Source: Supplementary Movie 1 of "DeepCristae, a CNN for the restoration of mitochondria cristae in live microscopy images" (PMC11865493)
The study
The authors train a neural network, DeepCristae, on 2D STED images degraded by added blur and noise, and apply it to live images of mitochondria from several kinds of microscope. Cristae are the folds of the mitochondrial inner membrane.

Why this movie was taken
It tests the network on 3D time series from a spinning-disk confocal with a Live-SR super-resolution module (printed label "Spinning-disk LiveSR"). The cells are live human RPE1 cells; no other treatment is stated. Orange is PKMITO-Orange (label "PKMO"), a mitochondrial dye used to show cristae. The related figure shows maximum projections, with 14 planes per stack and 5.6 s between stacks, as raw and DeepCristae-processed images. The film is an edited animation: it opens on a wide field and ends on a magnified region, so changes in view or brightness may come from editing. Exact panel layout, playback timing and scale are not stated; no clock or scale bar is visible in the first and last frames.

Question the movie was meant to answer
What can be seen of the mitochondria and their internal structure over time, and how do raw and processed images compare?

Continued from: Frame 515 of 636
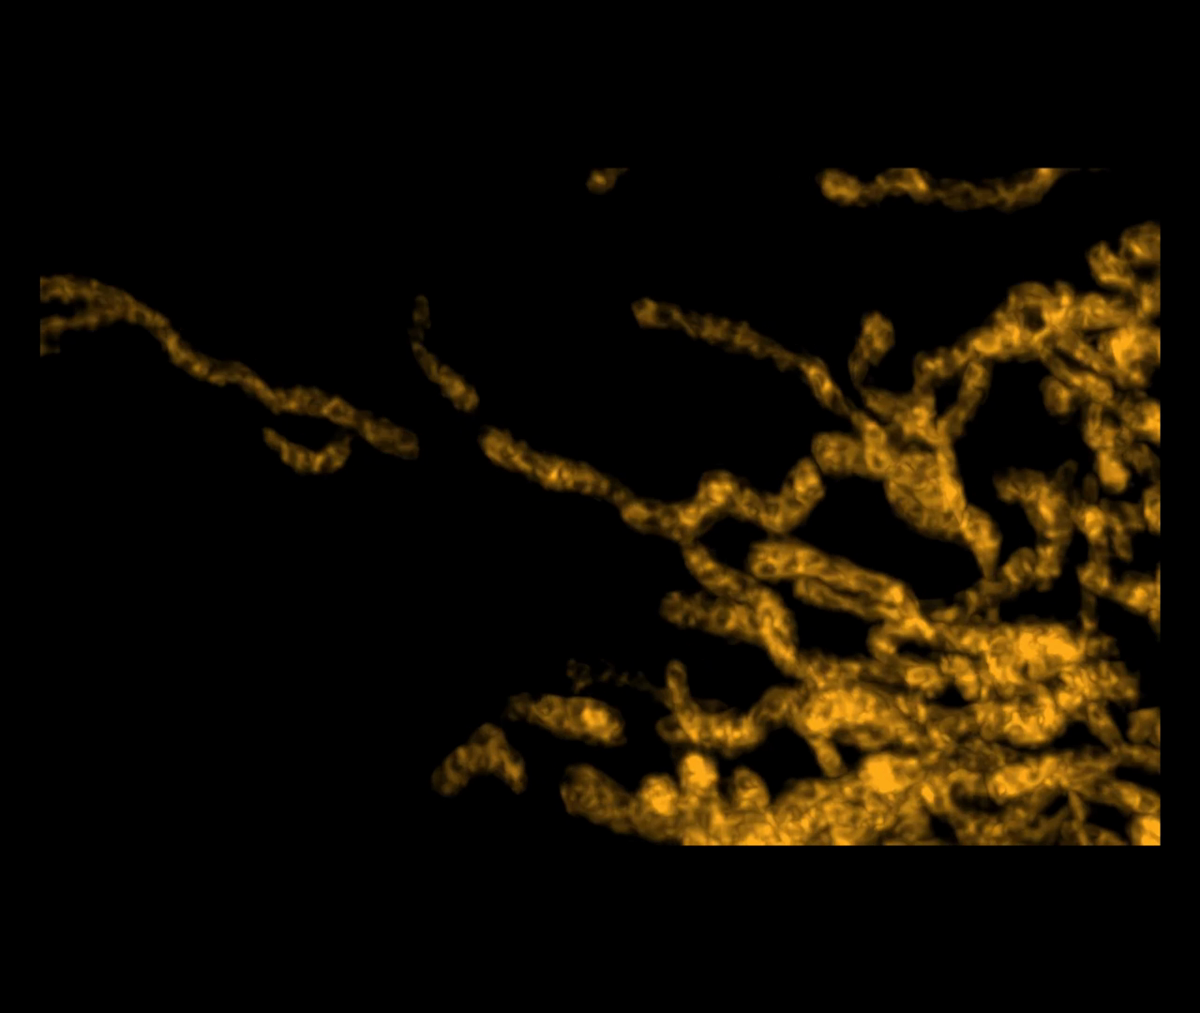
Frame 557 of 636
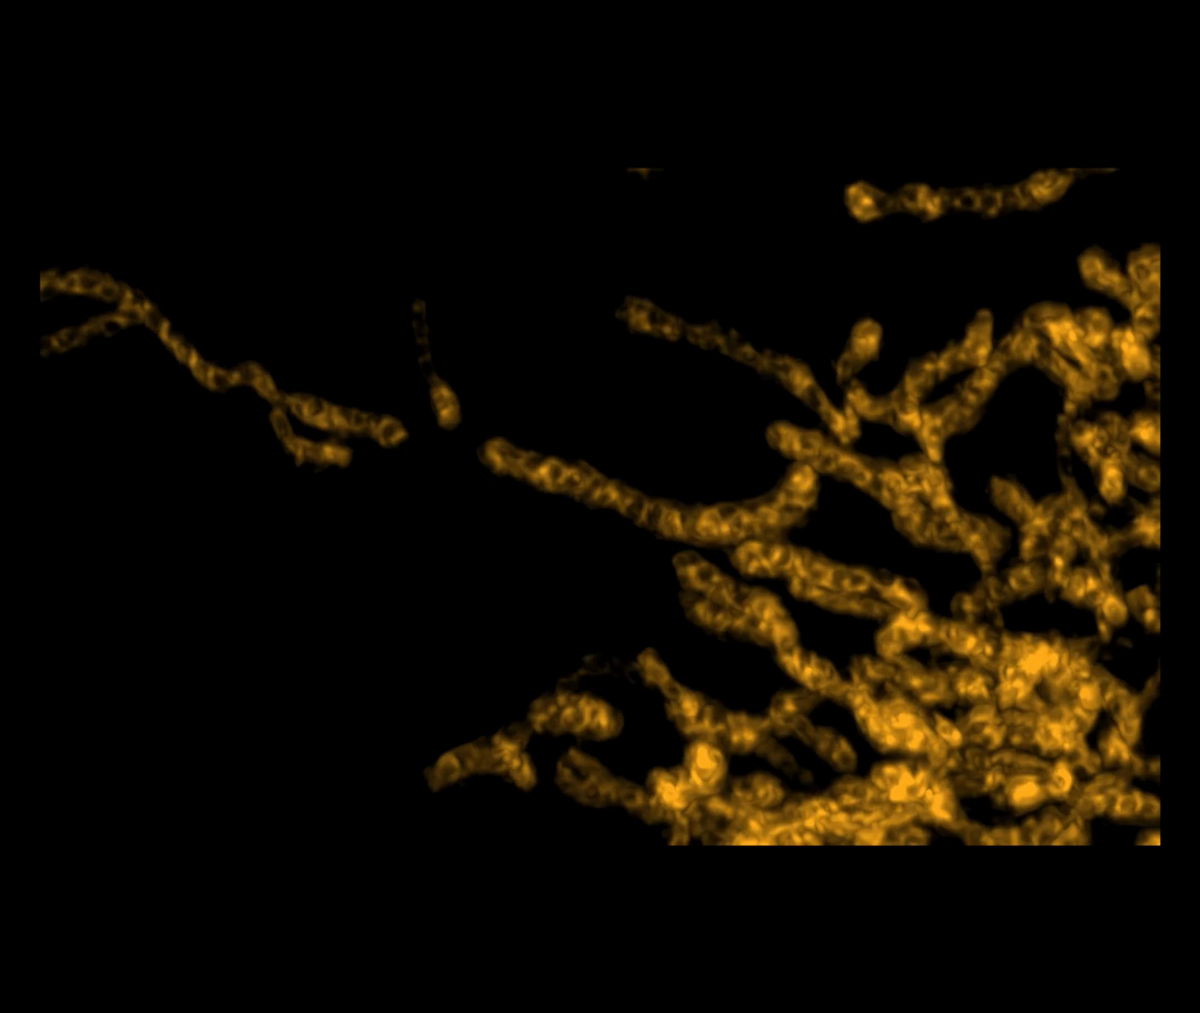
The fission holds: the three pieces of the outgoing mitochondrion stay separate. The detached upper branch touches the inner piece in one stack, but a gap reopens by the next and persists, so I see no lasting re-fusion. The PKMO bulb at that branch's cut end spreads into a taper and then gathers again above a thin, dim tail. The branch's total signal shows no steady loss, so inner membrane or dye probably shifts along it, although a changing tilt in depth could contribute.

The buckled inner piece relaxes into a smooth arc without breaking, as a flexible tubule would when compressive force from motors or neighbours is released. The forked mitochondrion beneath it lets go of a narrow neck and moves clear, and the fork's two arms close together, by contact or possibly fusion. The mitochondrion that had come alongside the outer piece now crosses it, its tip briefly emerging on the far side, which suggests overlap rather than fusion.

At the lower margin, the separated arched pieces approach and touch again, so my fission reading there is weaker than simple shifting contact. Dim pockets within tubules rearrange throughout, compatible with cristae remodelling, but noise and processing could also reshape them.

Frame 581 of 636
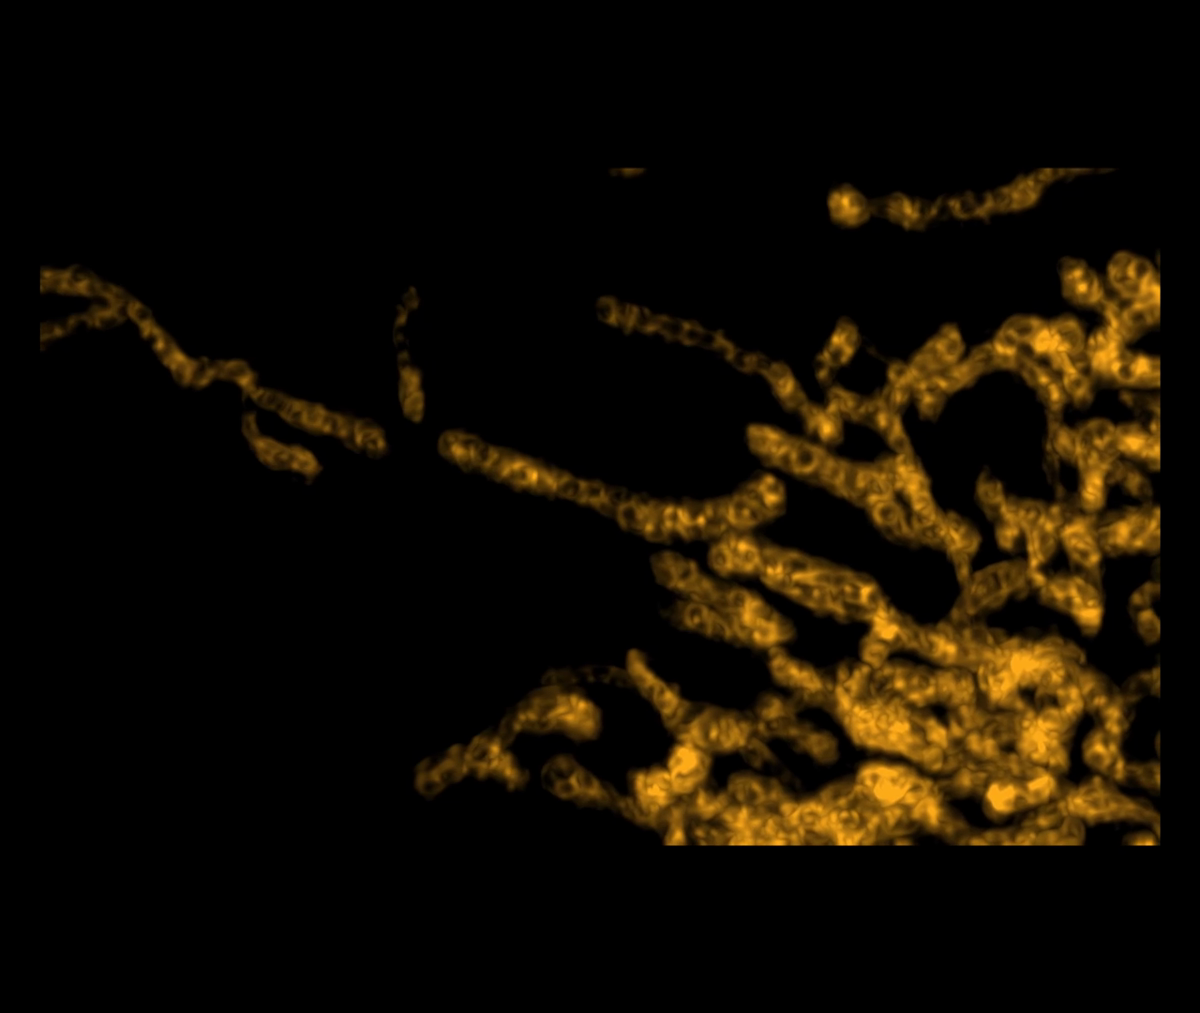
The network remodels briefly, then holds. In the last moving stacks, the forked mitochondrion beneath the inner piece bulges beside the tubule that continues it into the tangle, leaving a narrow waist between them. The waist still carries about two-thirds of the neighbouring PKMO signal, so I do not read this as a completed fission. It could be a constriction in one mitochondrion or two organelles overlapping end to end. The fork's two arms also reopen, so their earlier closure was probably contact rather than lasting fusion.

The inner and outer pieces of the divided mitochondrion come closer but stay separate, with the detached branch between them. Proximity alone has therefore not produced visible re-fusion; the outer membranes would have to be tethered and fused by mitofusins. The branch's PKMO bulb becomes more elongated above its cut end.

Near the tangle, a short, dim tubule now shows bands across its width, as transverse cristae or groups of them would. Afterwards shapes and internal patterns persist with only a smooth shift in view, so the film is probably holding one time point, and this stability says nothing about cristae.

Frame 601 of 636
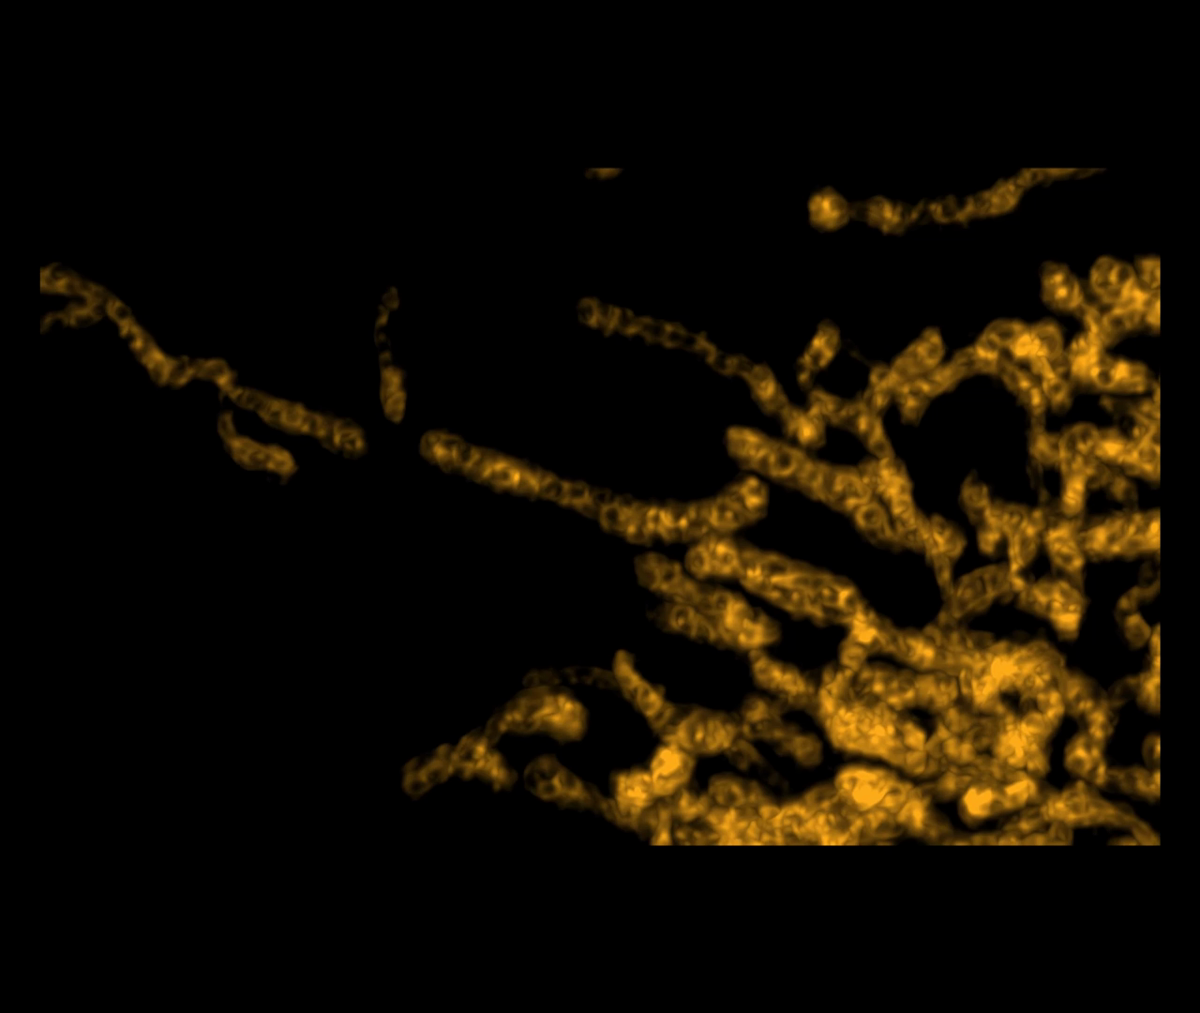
The mitochondria do not visibly remodel. The three pieces left by the fission keep the same gaps between them, the forked mitochondrion keeps its open arms and its narrow waist toward the tangle, and internal PKMO patterns persist. Everything shifts smoothly in one direction, slightly less near the lower margin, as a tilting 3D view of one held time point would produce. This pause therefore cannot show whether the fission lasts or whether the cristae are stable.

The tilt does help with internal structure. The short, dim tubule beside the tangle keeps its cross-bands as the angle changes, so they are unlikely to come from other mitochondria crossing it in depth. Stacked transverse cristae, or groups of them, remain the best explanation, although the network could still have sharpened them. Nearby, a thicker mitochondrion keeps a PKMO-rich ring around a dim centre, perhaps a matrix pocket enclosed by inner membrane, or a tubule seen end-on.

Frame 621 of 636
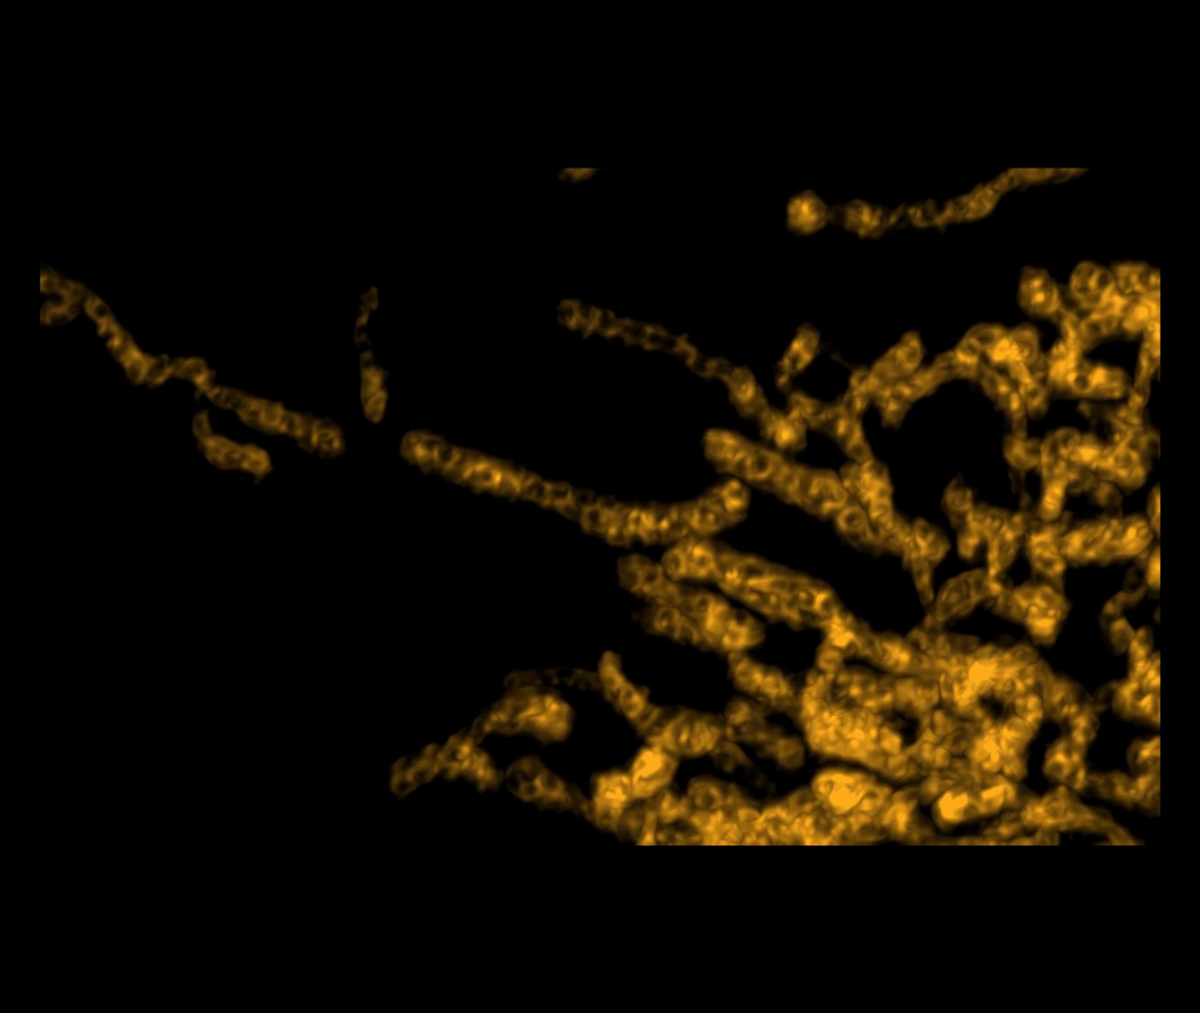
The mitochondria do not visibly remodel. The three fission products keep the same gaps between their ends, the forked mitochondrion keeps its waist toward the tangle, and the bulb-and-tail shape of the detached branch persists. Organelles drift smoothly in one direction by slightly unequal amounts, as the continuing tilt of one held time point would produce, so this adds nothing about how long the fission lasts or how stable the cristae are.

The changing angle still helps with connections. The thin limb descending from the convergence keeps meeting the tapered end of the cross-banded tubule, so the two probably lie at similar depth and may touch. Whether they share membrane or matrix is unknown, since PKMO cannot report content mixing. In the large rounded mass below, two dark openings persist among the curved, PKMO-rich bands. They fit spaces between looped or stacked tubules better than gaps between cristae, being wider than many neighbouring mitochondria's internal pockets.

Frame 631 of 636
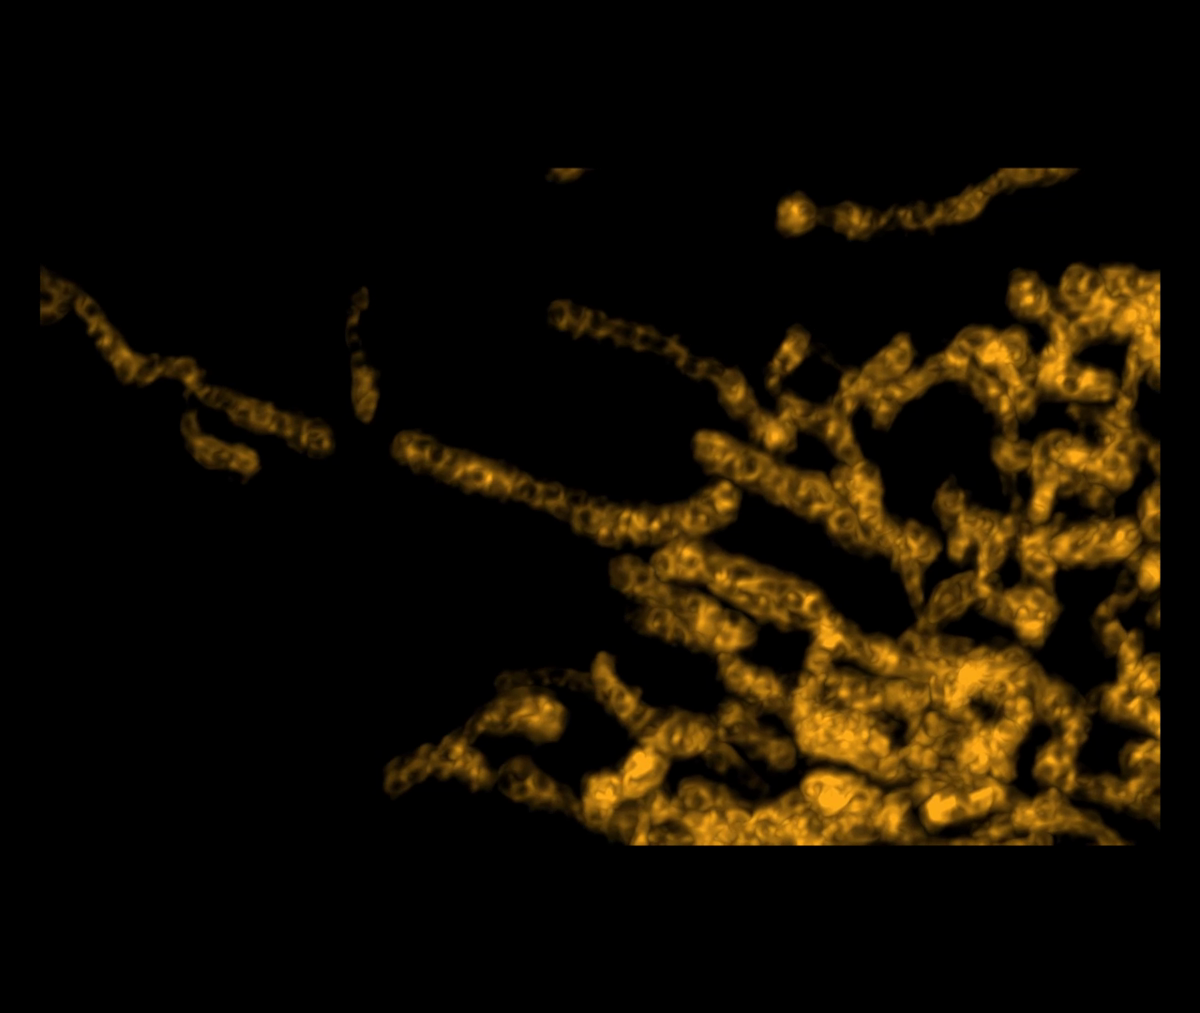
The mitochondria do not visibly remodel. The fission products keep their separate ends, the detached branch keeps its bulb and tail, and the whole network drifts smoothly together, as it would in the same held time point still being tilted. The film's closing stretch therefore adds no evidence about re-fusion, transport or cristae stability.

The internal pattern is worth a small correction. The dim tubule that I called cross-banded now reads more as a thin PKMO-rich rim around a dim interior, with only one or two bands partly crossing it. It is probably a mitochondrion with sparse or obliquely cut cristae and a relatively open matrix, rather than a regular stack. A short, brighter mitochondrion deeper in the crowd has clearer bands across its width and fits stacked transverse cristae better. In both, processing could have shaped the finest lines, so single bands cannot be counted as single cristae.

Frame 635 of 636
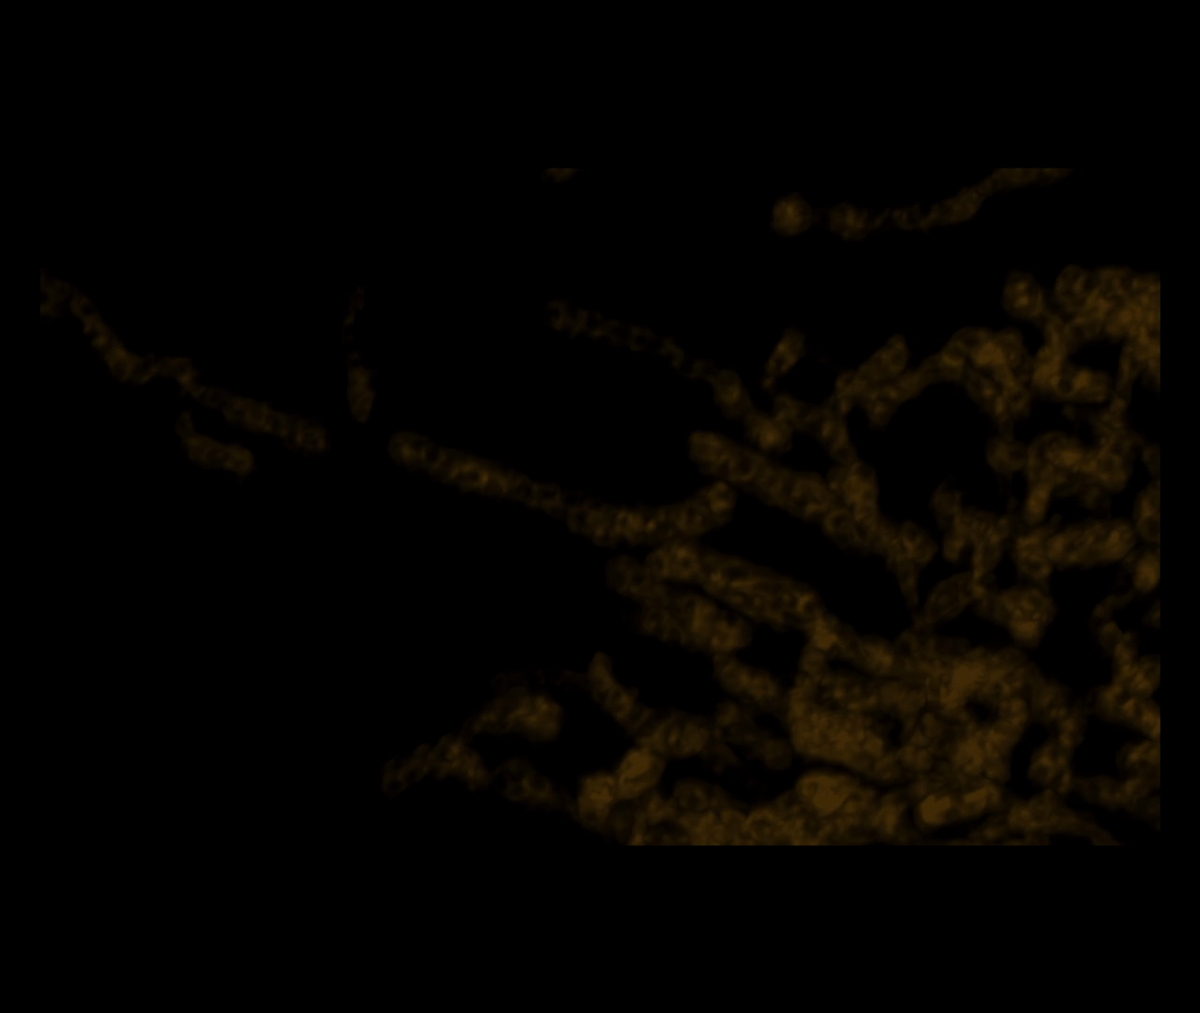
The mitochondria do not visibly remodel as the film ends. The three fission products keep the same gaps, the detached branch keeps its bulb and thin tail, and the rounded mass keeps its dark openings. PKMO signal falls steeply everywhere at once, from isolated outer tubules to the tangle, with shapes and internal patches preserved. This is almost certainly the film's closing fade, not loss of membrane potential or bleaching. In other cells, depolarisation often varies between mitochondria and can release cationic dye into the cytoplasm, and neither pattern appears here.

The sequence therefore leaves one well-supported event, the stepwise division of a branched mitochondrion into three pieces, preceded by an apparent parting and rejoining of its outer arm. After the final division, the detached branch touches the inner piece once, but no lasting re-fusion is seen before the hold. The movie also suggests that folded inner membrane continues through most tubules and up to the cut ends. Whether individual cristae rearranged during fission remains open, because noise and DeepCristae processing could shape the finest pattern.

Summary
RPE1 mitochondria form a tubular network that fission and fusion remodel, probably with microtubule motors positioning it. Cristae carry the respiratory machinery. From frame 1, mitochondria crowd one side of the presumed nucleus, while thin tubules reach outward. Through about frame 445 they do not remodel: the film magnifies, switches to processed images at about frame 179, and then probably tilts one held time point.

About 29 further stacks play from frame 449 to 565, some 160 s if each follows the last by 5.6 s. A small isolated mitochondrion travels outward. The outer arm of a branched mitochondrion parts from its branch point (frame 453) and has rejoined by frame 471. The inner arm then separates (frames 479–483), and the upper branch, now with the outer arm, detaches about three stacks later (frame 495). Three PKMO-labelled pieces remain. Drp1 probably constricts these sites, but it is unlabelled. The inner piece also loses contact with its neighbours at the far end, touches them again, buckles and relaxes into an arc by frame 557. The detached branch touches the inner piece once (frame 521) without lasting re-fusion. From about frame 567 the film probably holds one time point, and the signal drop at frame 635 is an editing fade.

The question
The movie answers partly. Raw images show tubule shape and network layout, but the interiors look almost evenly filled (frame 175). After DeepCristae, the same architecture contains PKMO-rich patches, rims and dim pockets, as grouped cristae and matrix would produce (frames 179–389). Processing also turns a smooth, dim band at the edge of the crowd into dots, a warning against reading its finest texture literally. Frames 449–565 show transport, shape change, parting, rejoining and stepwise division, with internal structure visible up to the cut ends. Cristae dynamics remain unresolved: internal patterns change between stacks, but noise and processing could contribute, and cristae in HeLa cells can change within a few seconds [PMC7603527], faster than these stacks. No independent reference confirms the finest bands, and the moving sequence appears only in processed form. Contrast clearly improves; accuracy at the level of single cristae is not shown.

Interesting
1. The branch point parts and rejoins before it finally divides, and the upper branch changes partner: it stays with the inner part during the first gap (frames 453–467) and with the outer part during the second (frames 483–491). Repeated fission and fusion at one site could explain this, as could loose end-to-end contact. I am confident in the final division, less so that the first parting was fission. Imaging Drp1, mitofusin and ER would test this; a photoactivated matrix protein would show when contents are shared.

2. The detached branch carries a PKMO bulb near its cut end by frame 503, which spreads into a taper and gathers again by frame 557 without steady loss of total signal. Inner membrane or dye may shift along the branch after fission, or the branch may tilt in depth. Confidence is moderate for the shape, low for the mechanism. Outer-membrane and matrix labels in full-depth raw stacks would distinguish these.

3. The inner piece loses its far contact (frame 483) at about the time it separates at the branch point, touches again by frame 499, then buckles (frame 513) and relaxes, while its side branch shrinks away. Lost attachment or tension could explain this. Confidence is moderate for the shape changes, low for the forces. Microtubule imaging, motor inhibition and laser cutting would test it.

